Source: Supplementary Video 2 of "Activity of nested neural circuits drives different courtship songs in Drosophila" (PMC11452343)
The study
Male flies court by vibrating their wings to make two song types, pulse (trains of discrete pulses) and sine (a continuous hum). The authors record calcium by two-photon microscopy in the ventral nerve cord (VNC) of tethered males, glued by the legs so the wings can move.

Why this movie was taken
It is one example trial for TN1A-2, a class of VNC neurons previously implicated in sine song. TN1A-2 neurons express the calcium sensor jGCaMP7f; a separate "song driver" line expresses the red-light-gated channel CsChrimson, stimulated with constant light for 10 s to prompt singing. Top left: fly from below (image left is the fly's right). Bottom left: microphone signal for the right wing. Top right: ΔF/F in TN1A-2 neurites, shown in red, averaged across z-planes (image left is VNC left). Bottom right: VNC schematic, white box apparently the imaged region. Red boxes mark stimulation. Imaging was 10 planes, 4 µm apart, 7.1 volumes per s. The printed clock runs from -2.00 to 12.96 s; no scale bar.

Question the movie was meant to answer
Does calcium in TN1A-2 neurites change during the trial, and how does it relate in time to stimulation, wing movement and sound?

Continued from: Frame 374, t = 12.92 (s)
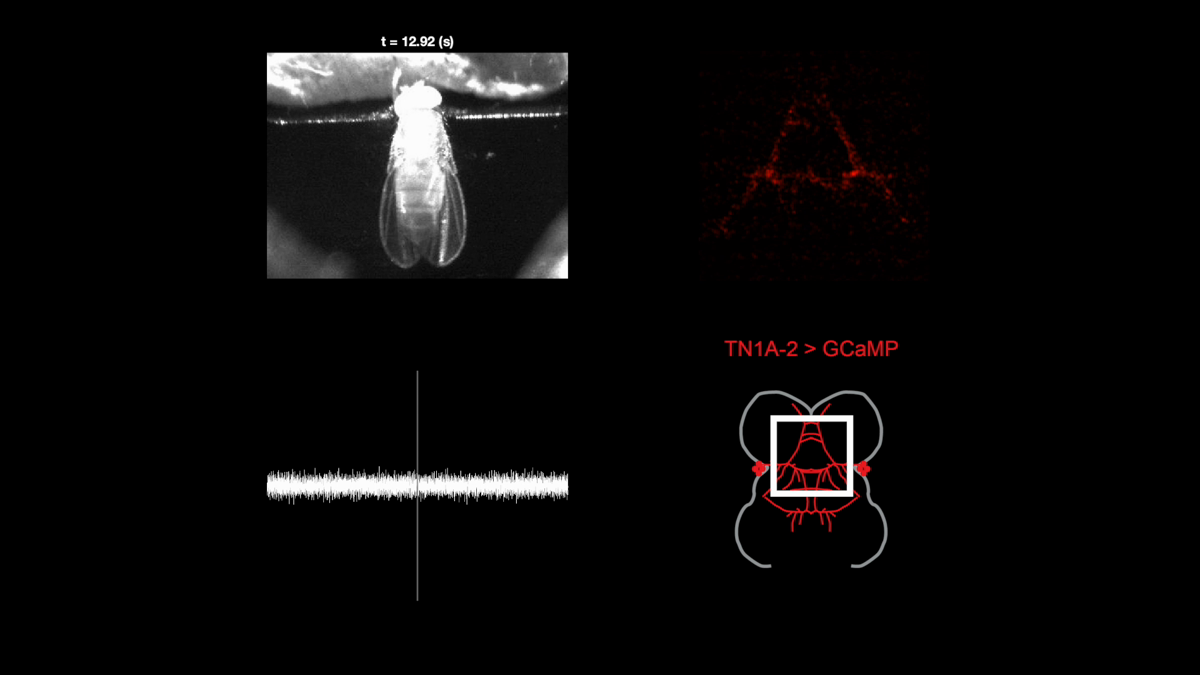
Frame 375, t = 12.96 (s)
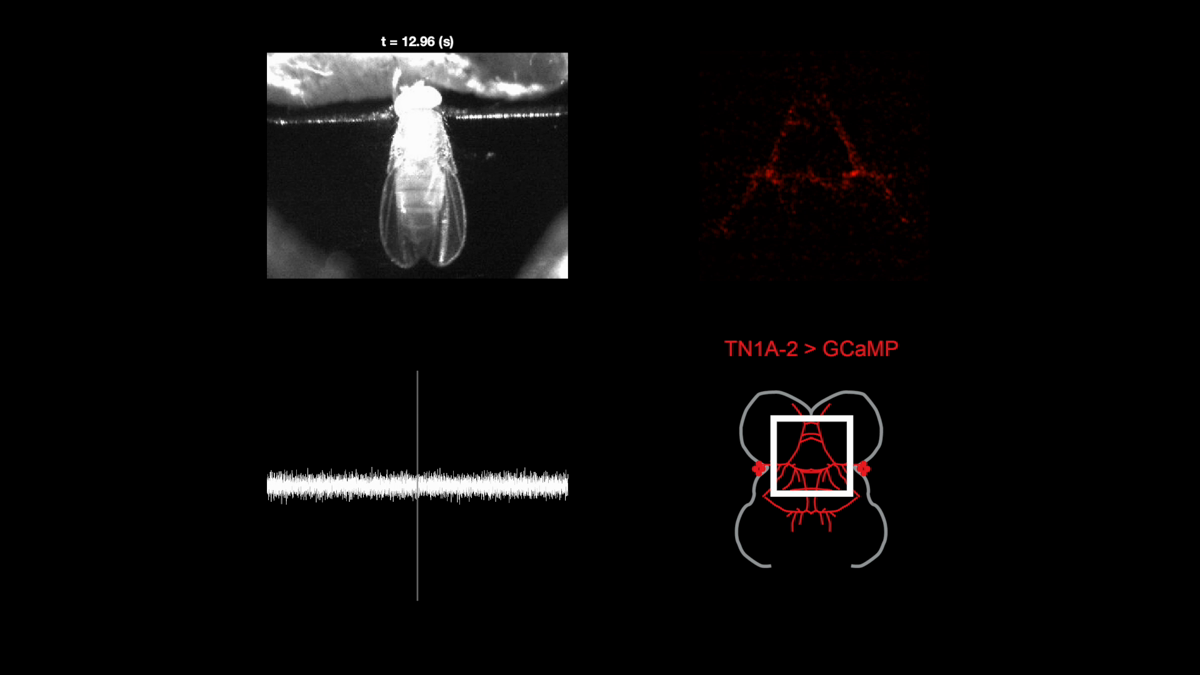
The system did not visibly change in this last 0.04 s. The male keeps his wings still over the abdomen, the sound stays at noise, and TN1A-2 calcium shows the same faint arbor. That interval is shorter than one imaging volume (about 0.14 s), so the unchanged calcium picture is the same volume shown again and says nothing about whether the decline has stopped.

The trial therefore ends with the male silent and his wings back in their resting fold, but TN1A-2 calcium still above its pre-stimulus level. The motor output has recovered well before these neurons have. The movie doesn't show how long full recovery takes, or whether the remaining signal reflects weak firing or slow calcium clearance.

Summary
The male's VNC circuits turn song driver activity into wing posture and vibration, and TN1A-2 neurons were recruited within that process. At -2.00 s the wings were folded and TN1A-2 calcium was near baseline. The wings opened at -0.24 s, before the light marker. Pulse song began about 0.3 s after light onset, with TN1A-2 still almost at baseline. Calcium rose weakly from 0.64-1.04 s and strongly by 1.20-1.60 s, as the sound thickened into probable sine, filled the paired arbors by 2.48 s, and peaked near 7.3 s. Under constant light the male alternated pulse trains with probable sine. Calcium fell by about 20%, 20% and 30% in the longer trains ending near 2.9, 6.6 and 8.0 s, dipped slightly at most brief groups, and recovered between them. Clear pulses ceased after about 8.2 s, yet calcium stayed near three quarters of its peak. After light offset at 10 s the wings refolded by about 10.45 s, while calcium halved in about 1.1 s and still faintly traced the arbor at 12.96 s.

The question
Yes, TN1A-2 calcium changes: scattered specks at -2.00 s become a bright arbor by 2.48 s, a clear answer. Timing is answered partly. The strong rise lags light and pulse onset by about a second and accompanies probable sine (1.20-2.48 s); later, calcium falls during pulse trains and rises as the thickened sound returns. Signal persists through brief pulse groups (5.92 s), near-silence (9.4-10 s) and still wings (11.04-12.96 s), so calcium tracks neither sound nor movement one-to-one. Sine is inferred from a thickened trace, imaging is slow, and this is one trial; it cannot separate song drive from wing feedback or show causation.

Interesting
First, TN1A-2 calcium dropped in pulse trains and recovered at 3.00 and 6.68-6.80 s, within about one volume of the hum's return, under constant drive. Mutual inhibition between pulse and sine neurons with rebound, reported elsewhere (PMC10600009), would do this. Confidence is moderate, because calcium also fell without pulses at 8.8-8.9 s and wing feedback is not excluded. Recording TN1A-2 voltage while silencing pulse neurons, with wings free or immobilised, would test it.

Second, calcium outlasted audible song and the light by almost 3 s, with a half-time several times the sensor's 0.28 s in fly visual neurons (PMC10060165). The persistence is clear, but its cause is not: tapering firing, lingering driver depolarization or slow calcium clearance. Electrophysiology after stimuli of different lengths, including driver recordings, could separate these.

Third, the left wing sat over the abdomen between pulses at 2.76, 4.04 and 6.36 s, was thrown outward on strokes, and returned outward for probable sine. Circuits may switch posture with song type, giving the two wings different roles. Confidence is moderate, since the train at 7.6-7.9 s kept both wings apart. High-speed video with a microphone per wing and steering-muscle imaging would test it.

